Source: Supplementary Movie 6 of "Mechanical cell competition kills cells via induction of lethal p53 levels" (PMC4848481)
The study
The authors co-culture wild-type (WT) MDCK dog kidney epithelial cells with MDCK cells silenced for the polarity gene scribble (scribKD, tetracycline-inducible shRNA), and ask how the two populations interact and compete.

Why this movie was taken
Cells were plated at low density so that separate WT and scribKD clones could be filmed when they first come into contact. It is a single-panel live time-lapse in transmitted light with a green overlay. WT cells are unlabelled; scribKD cells carry GFP (green, in the nuclei). Red arrows are particle image velocimetry (PIV) vectors, an overlay computed from the images that shows local direction and amount of displacement; the arrow scale is not given. The printed clock runs from 0 to 832 min over 65 frames, about 13 min per frame. No scale bar is visible in the frames supplied. The black side bands are not part of the image.

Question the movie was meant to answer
How do the cells of each population move around the time the two clones meet?

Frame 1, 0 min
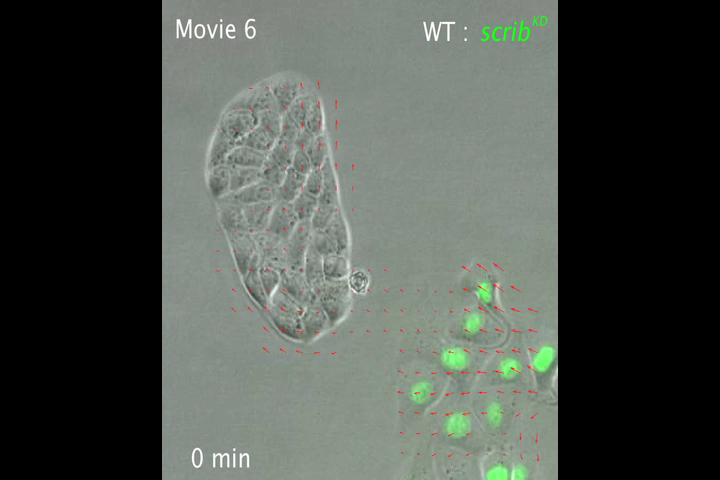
Two epithelial clones share one dish but are still separated by bare substrate, so each is behaving without direct contact with the other. MDCK cells normally adhere through E-cadherin junctions coupled to actomyosin, and cells at a free edge crawl outward on lamellipodia while pulling on their neighbours. Scribble is a scaffold of the basolateral polarity machinery, and its loss in epithelia can alter junctions, cell shape and directed migration.

The unlabelled WT cells form a cohesive island of several dozen small, tightly packed cells. Its smooth, bright margin suggests a thick colony edge, probably under tension, with little spreading. The scribKD cells, identified by nuclear GFP (which reports identity, not Scribble level), are far larger and flatter, with widely spaced nuclei and thin, faint margins. The rounded cell at the WT edge could be dividing, dying or extruded; one frame cannot tell.

PIV shows much of the scribKD sheet already moving broadly toward the WT side, while WT displacements run mainly along the flank facing the gap and, at the end nearer the scribKD clone, away from it. Ordinary spreading into free space could explain the scribKD motion, so attraction cannot be inferred. The test is whether contact makes either population stop, retreat, or move in a coordinated direction.

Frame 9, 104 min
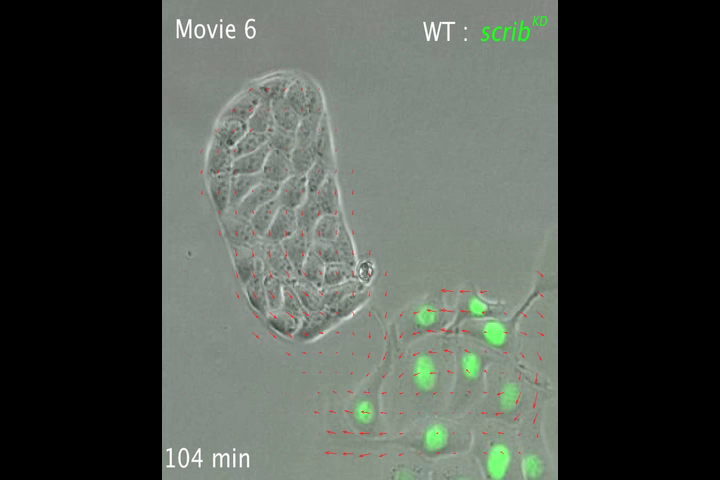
The scribKD clone closes the gap by spreading and makes first contact. Its leading nucleus moves steadily toward the WT side, about one nuclear diameter every 45 min, with front displacements strongest around 52-65 min and weaker by 104 min. Flat, thin lamellae and long processes suggest protrusive crawling, probably Rac/Arp2/3-driven, though neither is imaged. In other MDCK work, Scribble depletion likewise gives flatter, more fibroblast-like cells that adhere less well through E-cadherin [PMC3511384]. A brighter scribKD cell has moved in from the flank to join the upper cells, still drawn out into a long process.

One slender scribKD process reaches the nearest WT corner, just beside the rounded cell, by about 78 min and is still there at 104 min, so contact has probably begun, though thin membranes cannot be fully resolved. The WT island keeps its outline except at that corner, which starts to advance into a point at about the time and place of the touch. Displacements in its lower half now run roughly toward the scribKD clone, unlike at 0 min. This could be early directed movement set off by contact or ordinary fluctuation; persistence will decide.

The rounded cell becomes lobed at about 52-65 min without dividing, making mitosis less likely than extrusion or death.

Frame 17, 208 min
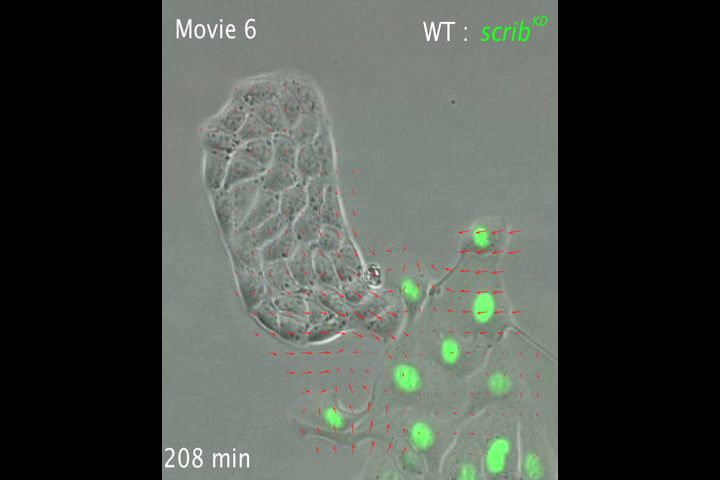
The WT island has begun to move toward the scribKD clone, and contact has grown from a slender touch to a broad interface. The corner that was a small point at 104 min is pulled out into a tongue several cells wide, growing where the scribKD process had touched it, and it abuts scribKD cells along its tip by about 195-208 min. Displacements in the lower WT half fluctuate but keep returning toward scribKD and are strong at 208 min, which argues against random fluctuation. Because WT cells behind the tongue move along with it, junctions are probably passing traction from leading cells to followers.

The scribKD approach slows markedly after the first touch: the leading nucleus and the upper one beside the WT corner cover ground at about a third of their earlier pace or less between 104 and 182 min. They have not retreated, however, and move toward WT again by 195-208 min, so the populations converge. One of them crawls along the gap behind a long leading process.

The far WT end has also become thinner and angular, so general spreading may contribute. The rounded cell stays attached, carried with the WT edge.

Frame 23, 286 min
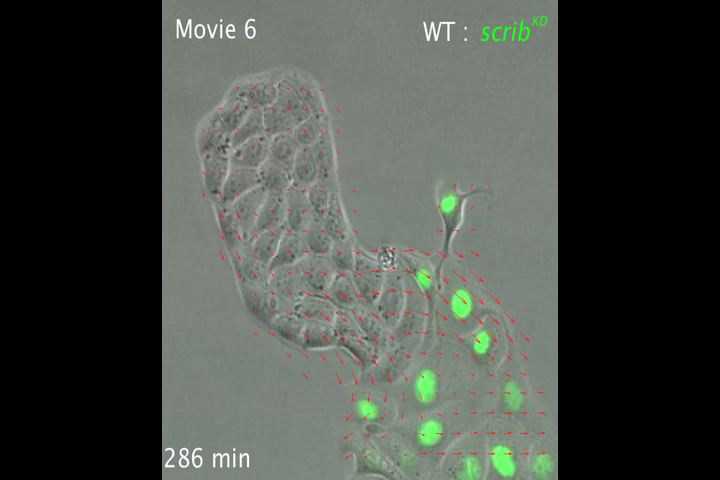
The two populations have stopped converging and now mostly move the same way, with WT cells advancing and scribKD cells beginning to give ground. The WT tongue has broadened into a front several cells wide, its leading cells flattened against scribKD cells. Motion toward scribKD now extends well back along the WT flanks, supporting force transmission through junctions, although the far end has hardly moved.

The scribKD response is staggered. Two nuclei opposite the tongue turn away first, from about 234-247 min as it pushes in, while the large upper cell keeps moving toward WT until about 273 min and then reverses; by 286 min it and its neighbours share the WT heading. The cell in the gap abruptly loses its hold: its long leading process collapses between 234 and 247 min and its nucleus recoils toward its own clone by well over a nuclear diameter by 260 min. No WT contact with it is visible, so lost substrate grip or a pull through scribKD neighbours is more likely than a push. The uppermost scribKD cell crawls off into free space, still tethered.

WT pushing and active scribKD retreat both fit at the interface; the movie measures no forces. The slender scribKD cell at the boundary, aligned along the WT front, suggests compression.

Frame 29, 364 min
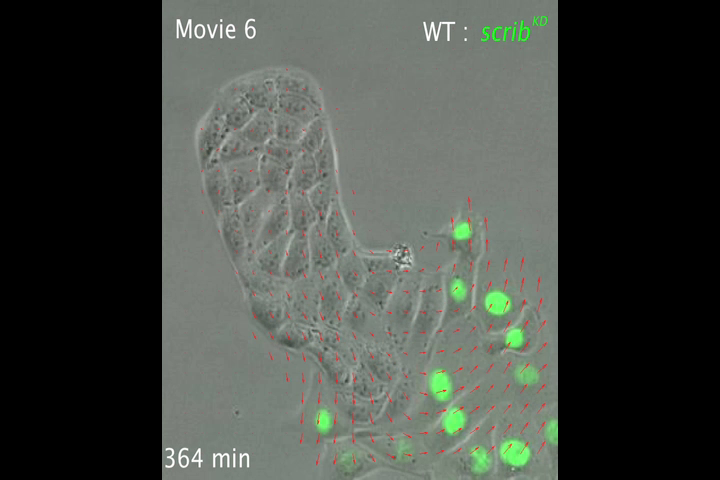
The WT front keeps advancing while scribKD cells move out of its path on both sides. The WT tongue drives into the scribKD clone, and the nuclei facing it part: the gap cell that had recoiled crawls outward again past the tongue's flank, while the rest move away on the other side, sharing the WT heading at first and then swinging toward the clone's free edge by about 325 min.

Several scribKD nuclei travel farther than the nearest visible WT boundary, including cells beyond the first row. Pushing alone would not readily give this, so active scribKD migration probably contributes, though pulling by scribKD neighbours could too.

Mid-island WT cells look elongated toward the front while the far end hardly moves, consistent with leaders stretching followers through junctions.

The uppermost scribKD cell did not escape: it is drawn back toward its clone by 312 min as its tether shortens, so some cohesion persists. The rounded cell on the WT edge turns ragged by 351 min, favouring death.

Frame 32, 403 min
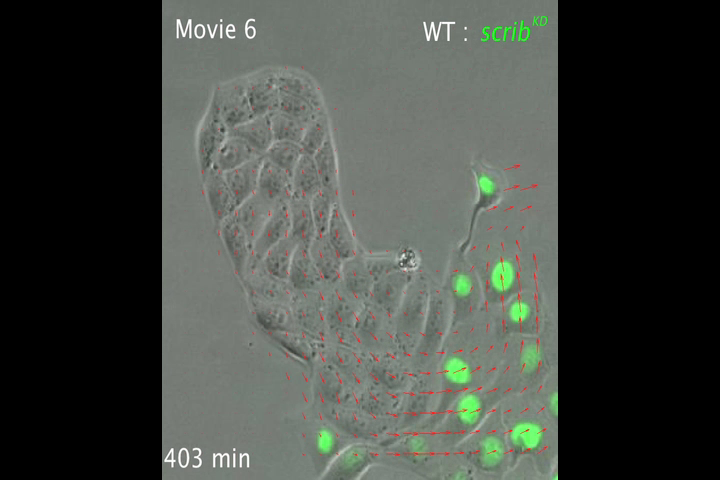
The scribKD clone is now retreating along most of the interface, fastest where WT pressure looks least direct. The two upper nuclei behind the first row travel well along the WT front, while the scribKD nucleus between them and the WT edge hardly shifts. A push relayed through that cell should not move its followers more than itself, so this strengthens the case for active scribKD migration.

The uppermost cell leaves again after its earlier return. It loses its side process by 390 min, forms a broad leading edge and draws out a thin tail still joined to its neighbour, as a polarised crawling cell does, probably contracting its rear with myosin.

WT cells follow: the tongue fills out into a broad, blunt front, and its displacements swing from along the tongue to squarely into the scribKD cells, whose nearest lower nuclei move off on a similar heading. There, pushing and retreat remain inseparable. Below the tip, one scribKD cell narrows into a thick-edged spindle by 403 min, perhaps through compression or partial detachment.

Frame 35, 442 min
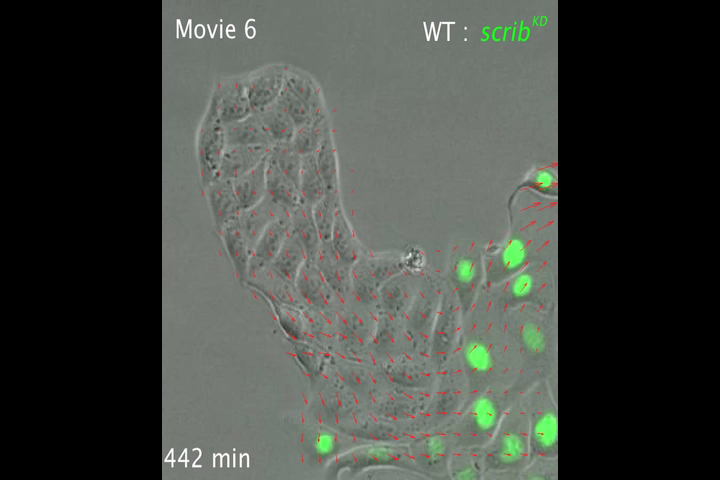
The WT island is now translocating as a body, not just spreading at its tip. Its front advances squarely while its outer flank, on the side away from the gap, pulls inward and leaves a thickened, folded margin, and displacements toward scribKD strengthen into mid-island. Leaders are probably hauling followers through actomyosin-linked junctions, with trailing adhesions letting go. The far end stays nearly anchored, so the island stretches.

The scribKD clone keeps yielding but fans out: upper nuclei move outward along and away from the front, lower ones straight away from it. The two nuclei facing the front, close together at 416 min, separate by 442 min. Movement at the lower interface peaks around 416 min, then slows. The first-row nucleus above that pair now moves too, but only a little over half as far as the followers behind it, so the earlier contrast weakens without disappearing and pushing may contribute more here.

The uppermost scribKD cell keeps crawling away at a roughly constant pace, its tail lengthening and dragging its attachment along without breaking. Below WT, the spindle cell stretches along the WT margin; the scribKD cell behind it barely moves.

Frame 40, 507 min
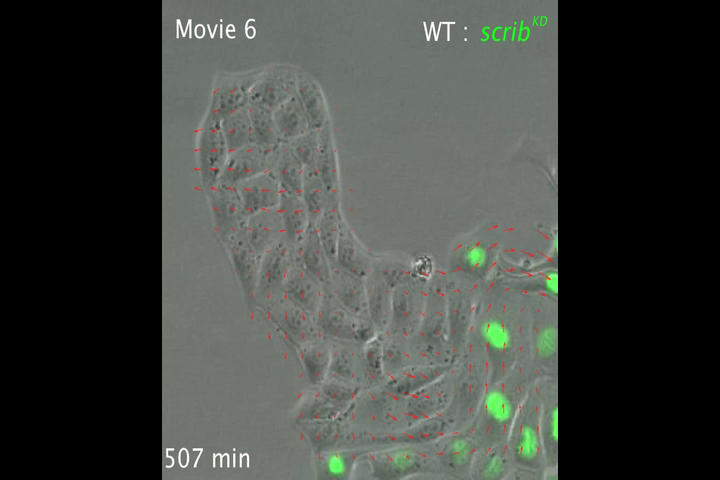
The WT island is still advancing, and the rear of its moving part is now readjusting. The folded outer flank bunches up and becomes rounded and refractile at 455-468 min, then flattens again into an angular edge with small protrusions by 507 min. That would fit cells releasing old adhesions, recoiling and re-spreading, so the fold was transient. WT displacements come in bursts, strongest along this flank at 494 min. The far end briefly points away from scribKD at 507 min, but its outline hardly moves, so it remains the anchor.

The scribKD cells keep yielding, and by 507 min those facing the front have turned to move along it. Above, the two follower nuclei again outrun the first-row nucleus, supporting active migration; that first-row cell spreads a broad lamella into free space. Below, scribKD nuclei slide along the WT margin, and the previously lagging one now moves away too, where pushing is equally plausible.

The uppermost cell leaves the field by 468 min, so its tether's fate is unknown.

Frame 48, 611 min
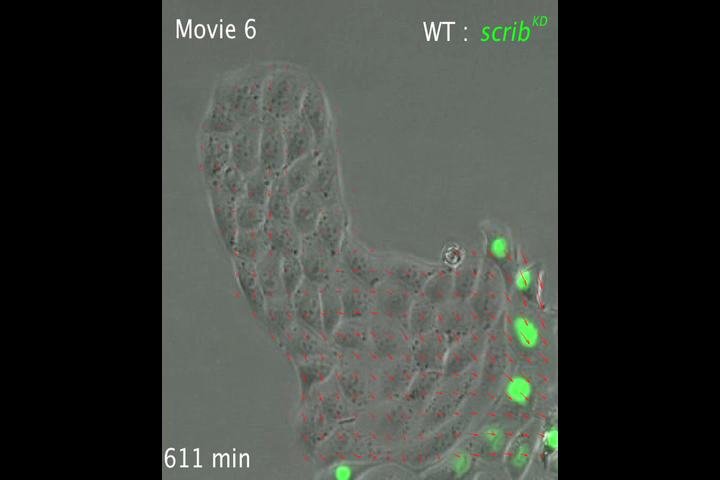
The WT island and the scribKD cells facing it now advance in step. ScribKD displacements sweep strongly along and away from the front at 520 min, fade by about 546 min, then turn until both populations share one heading at 611 min. Although these displacements come and go, the WT front itself moves steadily, about one scribKD nuclear diameter every two hours; it becomes smoothly curved and the first scribKD nuclei keep pace with it. That fits pushing, or retreat with close pursuit.

One scribKD cell breaks the pattern: it re-enters from free space by 546 min, moves back toward WT and joins the front row. Nearness to WT therefore does not simply repel every scribKD cell; a recoiling tether may have pulled this one in, and it may not yet have touched WT. Its neighbour loses its broad lamella and narrows. Another, lower down, looks rounded and ragged at 598 min, as in death, detachment or mitosis.

Within WT, paired refractile cells in the arm and near the old rounded cell at 546-585 min flatten afterward into smaller neighbours, suggesting divisions. Flank displacements toward the far end at 559 min are brief, and that end stays anchored while its margin becomes rounder.

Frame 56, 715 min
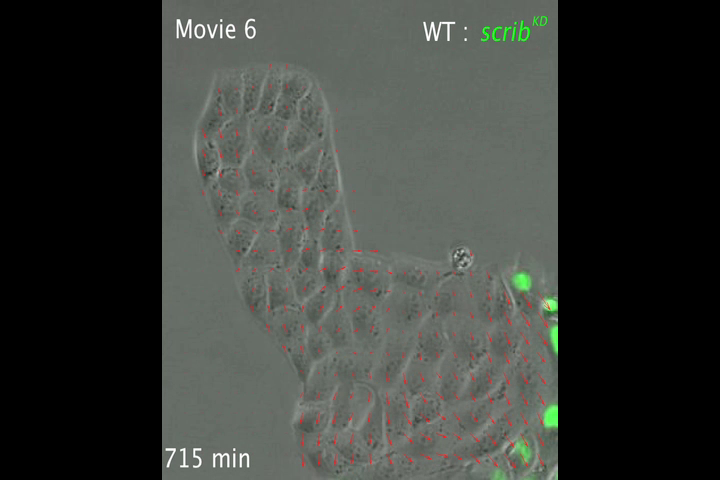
The WT island is still advancing with scribKD cells keeping pace ahead of it, while some WT cells appear to divide even at the interface. Just behind the front, a WT cell rounds at 650 min, is a close pair at 663 min, and separates into two flattening cells by 676-702 min. A refractile pair at the far end likewise gives way to a row of narrow cells. Division therefore appears compatible with migration and may help supply the expanding WT sheet, though mitotic rounding also causes local displacements there.

Local displacements remain pulsed while the front moves on steadily: scribKD displacements run along the front at 624 min, weaken by 650 min, turn outward at 663 min, then share the WT heading by 715 min. The scribKD cell that had rejoined the row becomes a small, thick-edged spindle and moves away with the front from about 637-650 min, so its return was temporary; squeezing or retraction could shape it. The scribKD cell above it, at the edge of the row, is drawn out narrowly at 637-650 min and then mostly slides along the WT margin.

By 715 min, WT displacements diverge between mid-island and the advancing lower region, probably stretching the tissue between them. The far end remains anchored.

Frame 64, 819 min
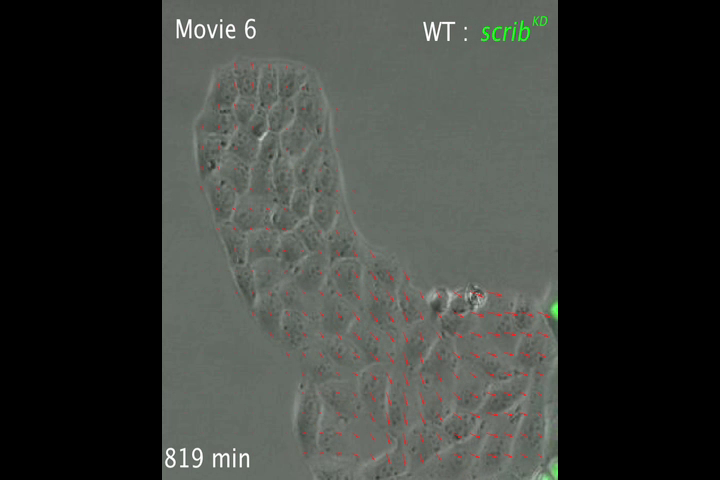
The WT island has nearly swept the scribKD clone out of view, and the pull of its advance now reaches back into mid-island. All but two scribKD nuclei have left the field by 819 min. The uppermost one retreats quickly until about 741 min, then slows to roughly the pace of the WT margin, which stays against its clone as it slips out of the field.

The divergence seen at 715 min has gone: mid-island WT cells now move toward the front. At the concave corner between the anchored arm and the advancing body, a WT cell rounds up at 728 min and looks like a pair at 741 min, probably dividing. The free edge beside it then becomes scalloped, with points reaching outward, and by 819 min the corner has become a smooth slope as this edge moves inward. Tension along the edge and through junctions probably draws arm cells into the body, with the division perhaps helping to loosen the corner.

A second WT cell, beside the old rounded cell, rounds by 806 min and appears as a pair by 819 min, again probably dividing. Displacements around it surge forward at 793 min, point rearward at 806 min, then strongly forward again; mitotic shape change or elastic recoil could explain the reversal. The far end remains anchored.

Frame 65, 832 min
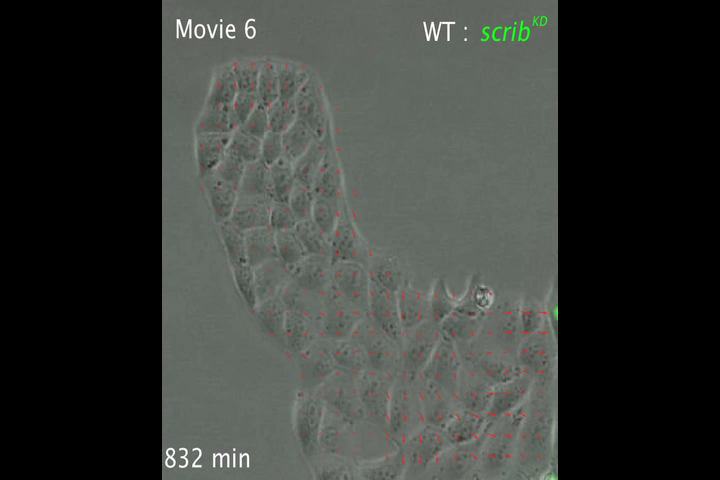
WT displacements ease after the burst at 819 min, but the front still heads into the scribKD clone, whose last two visible nuclei have almost left the field. Displacements weaken through most of the WT body and stay directed toward scribKD mainly near the interface.

Beside the old rounded cell, the refractile pair flattens within one frame. This fits daughters re-spreading after division, although release of a bunched edge could look similar. The margin there now forms a concave arc between two thin points reaching into free space, as a contractile actomyosin edge does between adhesions, and nearby displacements point inward.

Divergence has returned: the far end's displacements point away from the body while the lower arm moves toward it, probably stretching the arm, though the far outline barely shifts.

Over the whole movie, the populations first converge, then after contact WT cells advance collectively while scribKD cells mostly retreat, so the response is asymmetric. Whether WT cells push, or pursue scribKD cells that flee, remains open because this movie measures no forces.

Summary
MDCK cells crawl by protrusion and probably transmit traction through E-cadherin and actomyosin, neither of which is imaged here. At 0 min the WT island is compact, smooth-edged and little spread, while the flatter, process-bearing scribKD cells are already moving across the gap toward it. A slender scribKD process touches the nearest WT corner by about 78 min. That corner then grows into a tongue, the scribKD approach slows, and contact is broad by about 195–208 min. ScribKD cells reverse in a staggered way, those opposite the tongue from about 234–247 min and others by 273–299 min. WT then advances as a cohesive sheet: its front broadens, its rear flank pulls inward (442 min), and its far end stays anchored, so the island stretches into an arm and an advancing body. ScribKD cells move outward or along the front, and by 611 min those facing it share the WT heading. Local displacements come in pulses, but the front itself moves fairly steadily, about one scribKD nuclear diameter every two hours, and some WT cells appear to divide meanwhile. By 819–832 min WT occupies most of the former scribKD area in view, and the remaining scribKD nuclei are leaving the field.

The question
Largely answered for movement, not for mechanism. Before contact, scribKD cells approach WT while the WT island largely holds its outline (0–78 min). From first touch to broad contact, WT extends toward scribKD and the scribKD approach slows (78–208 min). Afterward WT advances collectively and scribKD cells mostly reverse (286, 442, 611 min), continuing to 832 min. Individual scribKD cells vary, and one returns temporarily around 546 min. This movie is one encounter, but companion movies of the same study help. A second WT–scribKD encounter (Supplementary Movie 4) also shows WT moving into scribKD territory from the touched corner while its far end stays put. In single-genotype co-cultures (Supplementary Movie 5), the scribKD–scribKD boundary stays near the contact line for almost 6 h and the WT–WT boundary drifts only slowly, with no tongue or chase. That favours a response specific to WT meeting scribKD over ordinary spreading. Whether WT cells push, or chase cells that actively retreat, remains unresolved: PIV shows displacement, not force, and has no scale.

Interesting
1. Some scribKD followers outrun the first-row cell next to WT (403, 442, 507 min). This suggests active retreat, or pulling by neighbours, beyond simple pushing. Confidence is moderate. Traction-force microscopy, combined with Rac or Arp2/3 inhibition in scribKD cells alone, could separate these.

2. The WT far end stays anchored while the body advances (442–832 min), with cells in the body flatter and more spread than many in the arm. Tension may be stretching the tissue, and perhaps promoting the divisions seen near the front and elsewhere. The stretch is well supported, but a link to division is speculative. Laser cuts across the arm and a cell-cycle reporter would test both.

3. The populations stay segregated along a smooth front, with no scribKD nuclei visible inside the WT sheet (611 min). E-cadherin is a good candidate for holding this interface together: in a companion movie with E-cadherin contacts blocked (Supplementary Movie 8), scribKD nuclei scatter among WT cells. The description of another (Supplementary Movie 9) says that lowering scribKD E-cadherin "down to wild-type levels" prevents contact mediated migration, which implies that these scribKD cells carry more E-cadherin than WT. Other MDCK work found instead that Scribble loss weakens E-cadherin adhesion [PMC3511384], so expression and adhesive strength may differ. Segregation here is fairly certain, its mechanism is not. Imaging E-cadherin and myosin at the first touch, with junction ablation, would help.

